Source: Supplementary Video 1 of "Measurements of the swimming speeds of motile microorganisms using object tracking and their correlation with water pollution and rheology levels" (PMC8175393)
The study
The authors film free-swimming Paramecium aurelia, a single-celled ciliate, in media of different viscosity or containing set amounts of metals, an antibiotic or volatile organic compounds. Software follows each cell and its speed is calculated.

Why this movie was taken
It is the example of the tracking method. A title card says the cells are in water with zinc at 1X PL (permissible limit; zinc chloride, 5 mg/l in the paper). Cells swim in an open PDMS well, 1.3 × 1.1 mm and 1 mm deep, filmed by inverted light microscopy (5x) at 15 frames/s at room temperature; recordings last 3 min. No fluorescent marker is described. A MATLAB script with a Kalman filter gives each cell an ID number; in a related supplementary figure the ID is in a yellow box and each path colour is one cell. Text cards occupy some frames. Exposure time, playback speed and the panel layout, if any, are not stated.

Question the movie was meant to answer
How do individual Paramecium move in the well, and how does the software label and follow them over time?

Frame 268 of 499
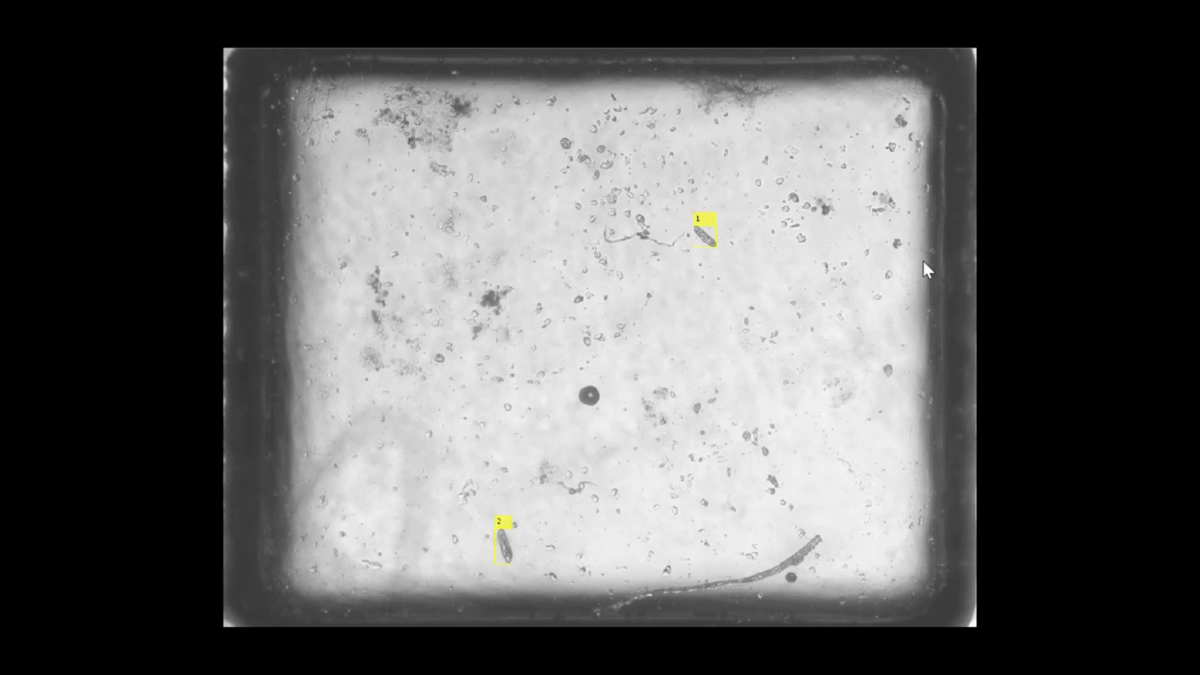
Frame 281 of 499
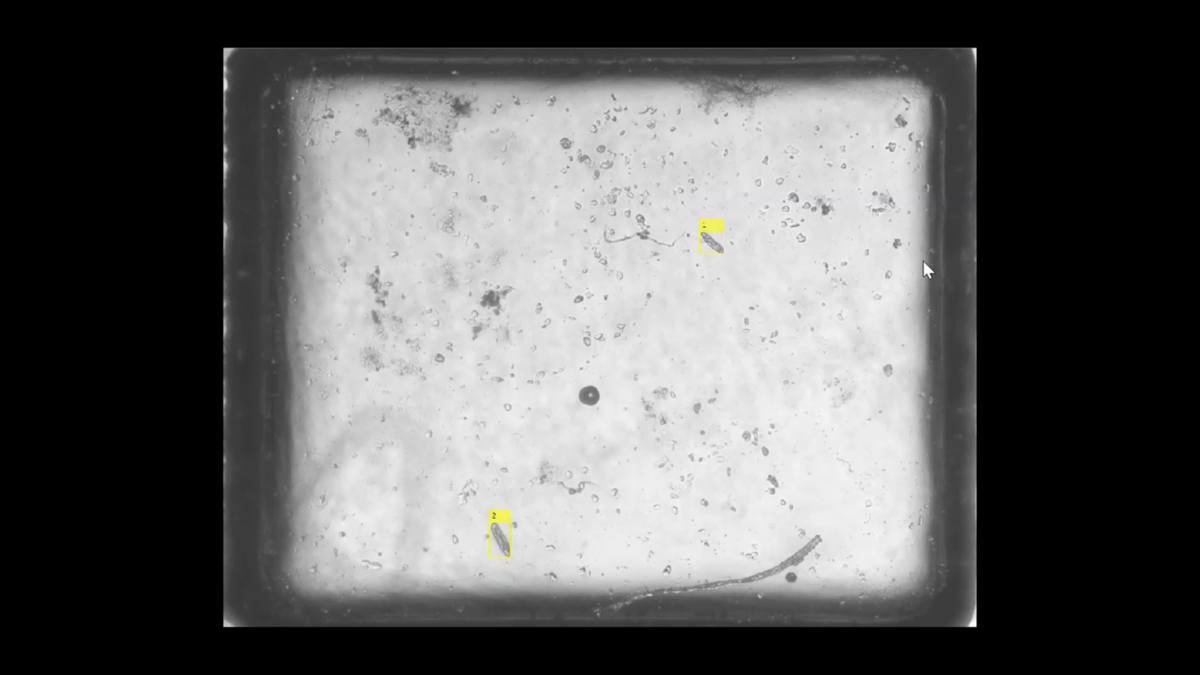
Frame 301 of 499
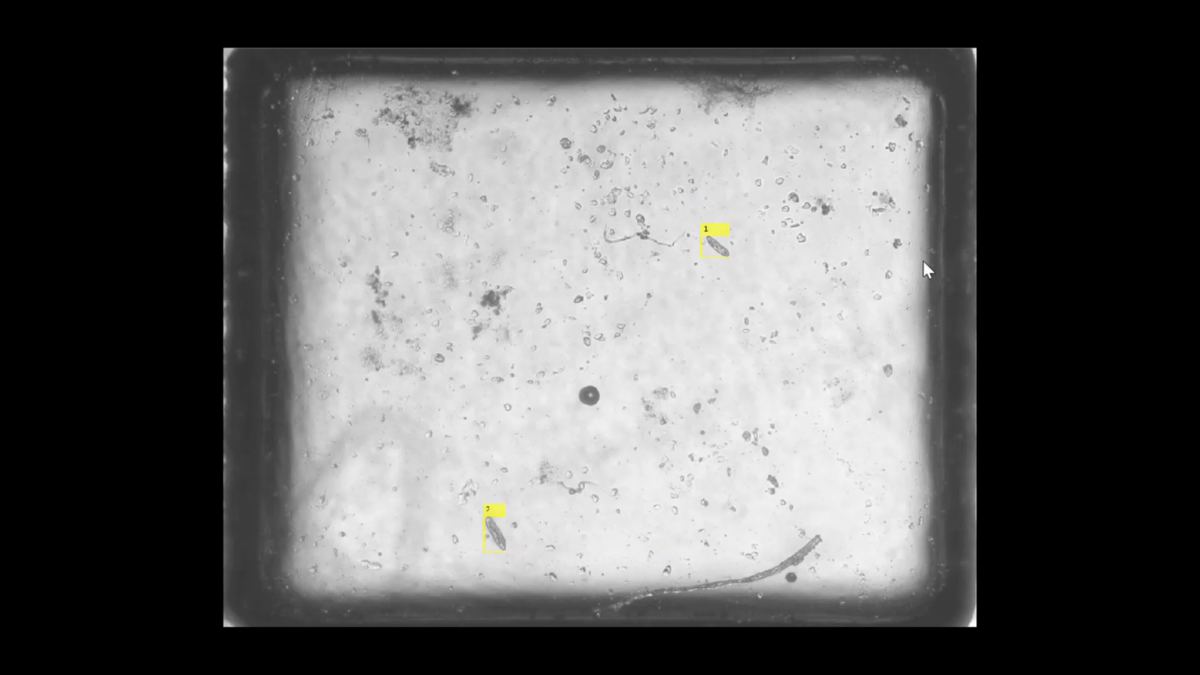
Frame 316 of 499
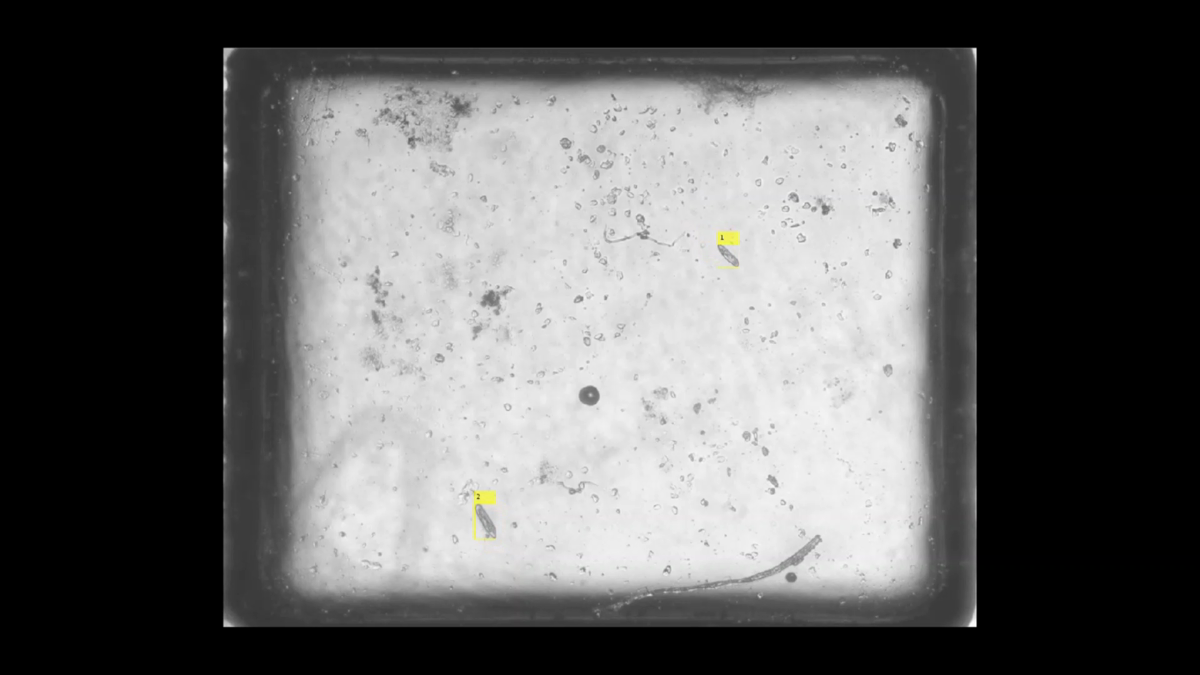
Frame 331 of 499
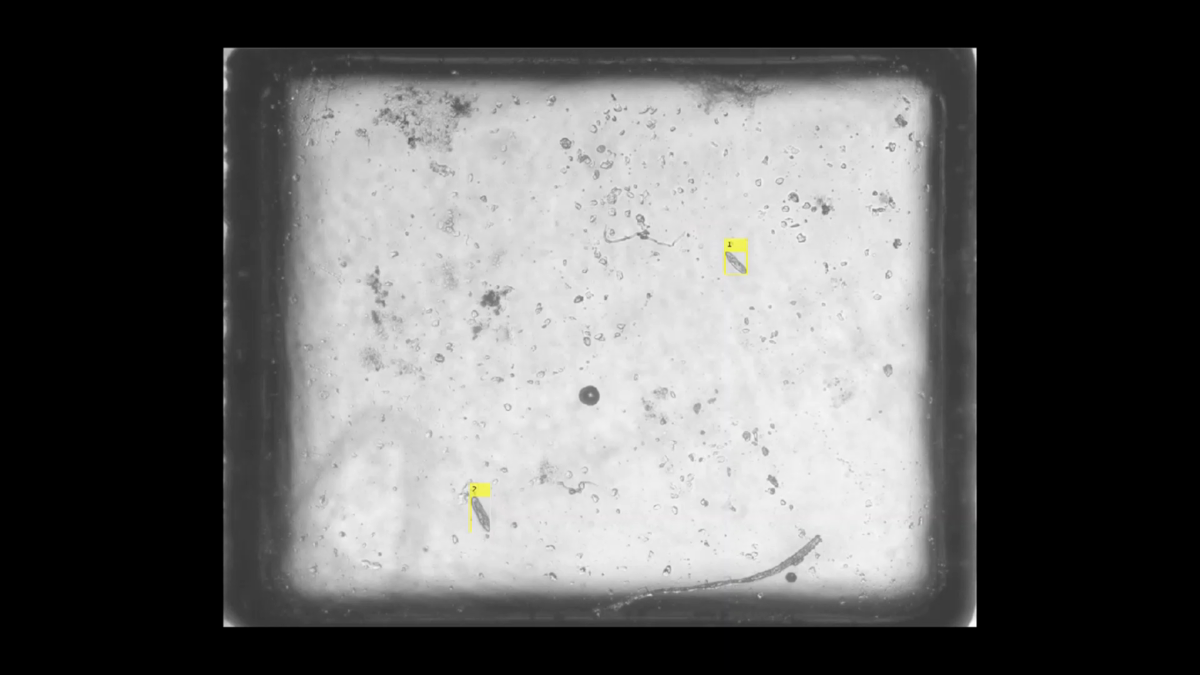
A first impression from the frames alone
Both cells seem to swim unusually slowly, and the camera rate gives an upper limit despite the unknown playback speed. Seen: each image is held for about six file frames. Per fresh position, cell 2 gains about 0.2 body length at its fastest (363-383) and cell 1 about 0.15. Inference: a visible mouse cursor suggests a screen recording of the tracker, so playback need not be real time. If the camera ran at the stated 15 frames/s, successive fresh positions cannot be less than 1/15 s apart, and skipped images would only lengthen the gap. That caps the cells at roughly 2-3 body lengths/s without using the uncertain length scale. On the stated well width, the average over these runs is of order 100 µm/s. Established knowledge: free-swimming Paramecium commonly moves several body lengths per second, often near 1 mm/s. The earlier notes treated slowness as undecidable, but the cap makes it testable. Zinc, starvation, surface contact, temperature or an edited video could each explain it, and there is no control here.

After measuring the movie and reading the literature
Zinc-treated Paramecium swim slowly; published scale looks wrong
Two of two zinc-treated Paramecium in this film move at most about two to three body lengths per second if the stated camera rate is right, which fits the slowing the paper reports, but the paper's millimetre distances are several times larger than its example films show.

What could not be tested comes first: there are no raw timestamps and I found no plain-water clip, so neither the camera rate nor zinc as the cause can be confirmed here.

The observation holds in 2 of 2 cells. The picture changes only every six to seven file frames. Over 20 fresh images in frames 268-403, the cells advance 4.2 and 5.6 px per image, 0.15-0.16 body length, rising to 0.2 in the second cell's best run. At the stated 15 frames/s this caps them at about 2.3-3.1 body lengths/s. The first reader's argument is sound, conditional on that rate.

In the one other zinc 1X clip, one cell's median step is 0.84% of well width, against 0.67% and 0.89% here; that file was subsampled, so its value is an upper bound. The same tracking finds larger steps in single cells with copper, erythromycin or solvents at 1X (1.1-1.8%) and smaller ones with zinc or copper at 5X (0.2%), so it can see both fast and slow movement.

In absolute terms the scale is doubtful: on the stated well, the two cells would be only 55 and 75 um long. With an assumed 120 um body, the caps become about 280-370 um/s. Against a published median of 472 um/s (PMC9946239) or a compiled 1650 um/s for P. aurelia (PMC6634970), they are slow but not extraordinary.

The source paper already reports this slowing: about 0.8 mm/s at zinc 1X against 1.86 mm/s in control, p<0.0001. Direction agrees; size does not. SFig 4 implies 26 px per frame for zinc 1X in this movie, five to six times either cell's step. In 8 of 8 clips from the other movies, one cell each, the step falls short of the plotted mean by 2.9-11.3 times. Two of two hand-traced published paths are also short: zinc 5X about 4.5 mm drawn against 47 mm plotted, and '4.5 cP' about 2.5 against 17 mm.

Evidence against a simple scale error: the ratio is not constant; clips last 10-20 s and show different cells from the 3 min paths; hand traces miss jitter; tracker jumps could inflate distances. The cause of the mismatch is untested.

Verdict: slow swimming is real in these two cells, ordinary as biology, and already the paper's own zinc result. What is left is a probable several-fold inconsistency in its absolute distances, which raw timestamps and a stage micrometer image would settle.

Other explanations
A. Slow individuals or a slow stretch: about 25%. For: two cells only; one starts in debris, one in wall shadow. Against: the one other zinc 1X clip is similar.
B. Camera faster than 15 frames/s: about 10%. Zinc 1X would need about 70-90 frames/s to reach SFig 4. Against: Methods and SFig 4 both say 15.
C. Tracker display skipped images: about 20%. Then true speed is lower and the mismatch larger.
D. Stated well size wrong by about 2 times: likely contributor, about 75%. For: bodies of 44-78 um. It would raise um/s, but would not alter body lengths/s, nor the gap between drawn and plotted paths if both used the same scale.
E. Tracker jitter or identity jumps inflate plotted distance: possible contributor, about 40%. For: 'predicted' box on a nearly hidden cell, straight repeated strokes in the light blue Fig 2A path. Against: the zinc 5X path is smooth and still about 10 times short.
F. Drawn paths cover less than 3 min: about 20%. Captions say 3 min. It would not explain the step mismatch in the movies.
G. Surface contact, starvation, temperature: untested.

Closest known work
Nearest: PMC8175393 (source, opened): same organism, zinc dose and tracker; reports the slowing. Left as new: only the mismatch between its plotted distances and its movies/drawn paths.
PMC9946239 (passages opened): free-swimming paramecia, median forward speed 472 um/s; no zinc.
PMC6634970 (passages opened): table entry P. aurelia 244 um, 1650 um/s, about 6.8 body lengths/s; no zinc.
PMC4541324 (passages opened): Paramecium about 2-2.4 mm/s, including thin films, so confinement alone need not make cells slow.
PMC10206458, PMC3073933 (opened by word search): no usable speed in passages returned.
PMC9687118 (Euglena metal velocity bioassay, listing only): not opened.
No comment or correction on the source paper appeared in one search.

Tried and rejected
Every file frame as data: rejected, most are held duplicates. Real-time playback as sole estimate: rejected, fresh-image rate differs between movies. First batch tracker gave no output and was rerun (26); its well widths were wrong and were remeasured (35, 38), and its debris/text tracks were not used. First-reader '100 um/s': lies between the real-time figures (39-51) and caps (131-173), but rests on a doubtful scale. A constant scale factor: rejected, ratios run from 2.9 to 11.3 (38). My earlier statement that only relative differences stand: withdrawn, untested. Light blue zinc 1X and green control paths not traced because they overlap. The 0.05% MC clip had no unambiguous SFig 4 total: the 4.5 cP panel is captioned 0.5%, while Table S1 gives 0.05% as 4.5 cP.

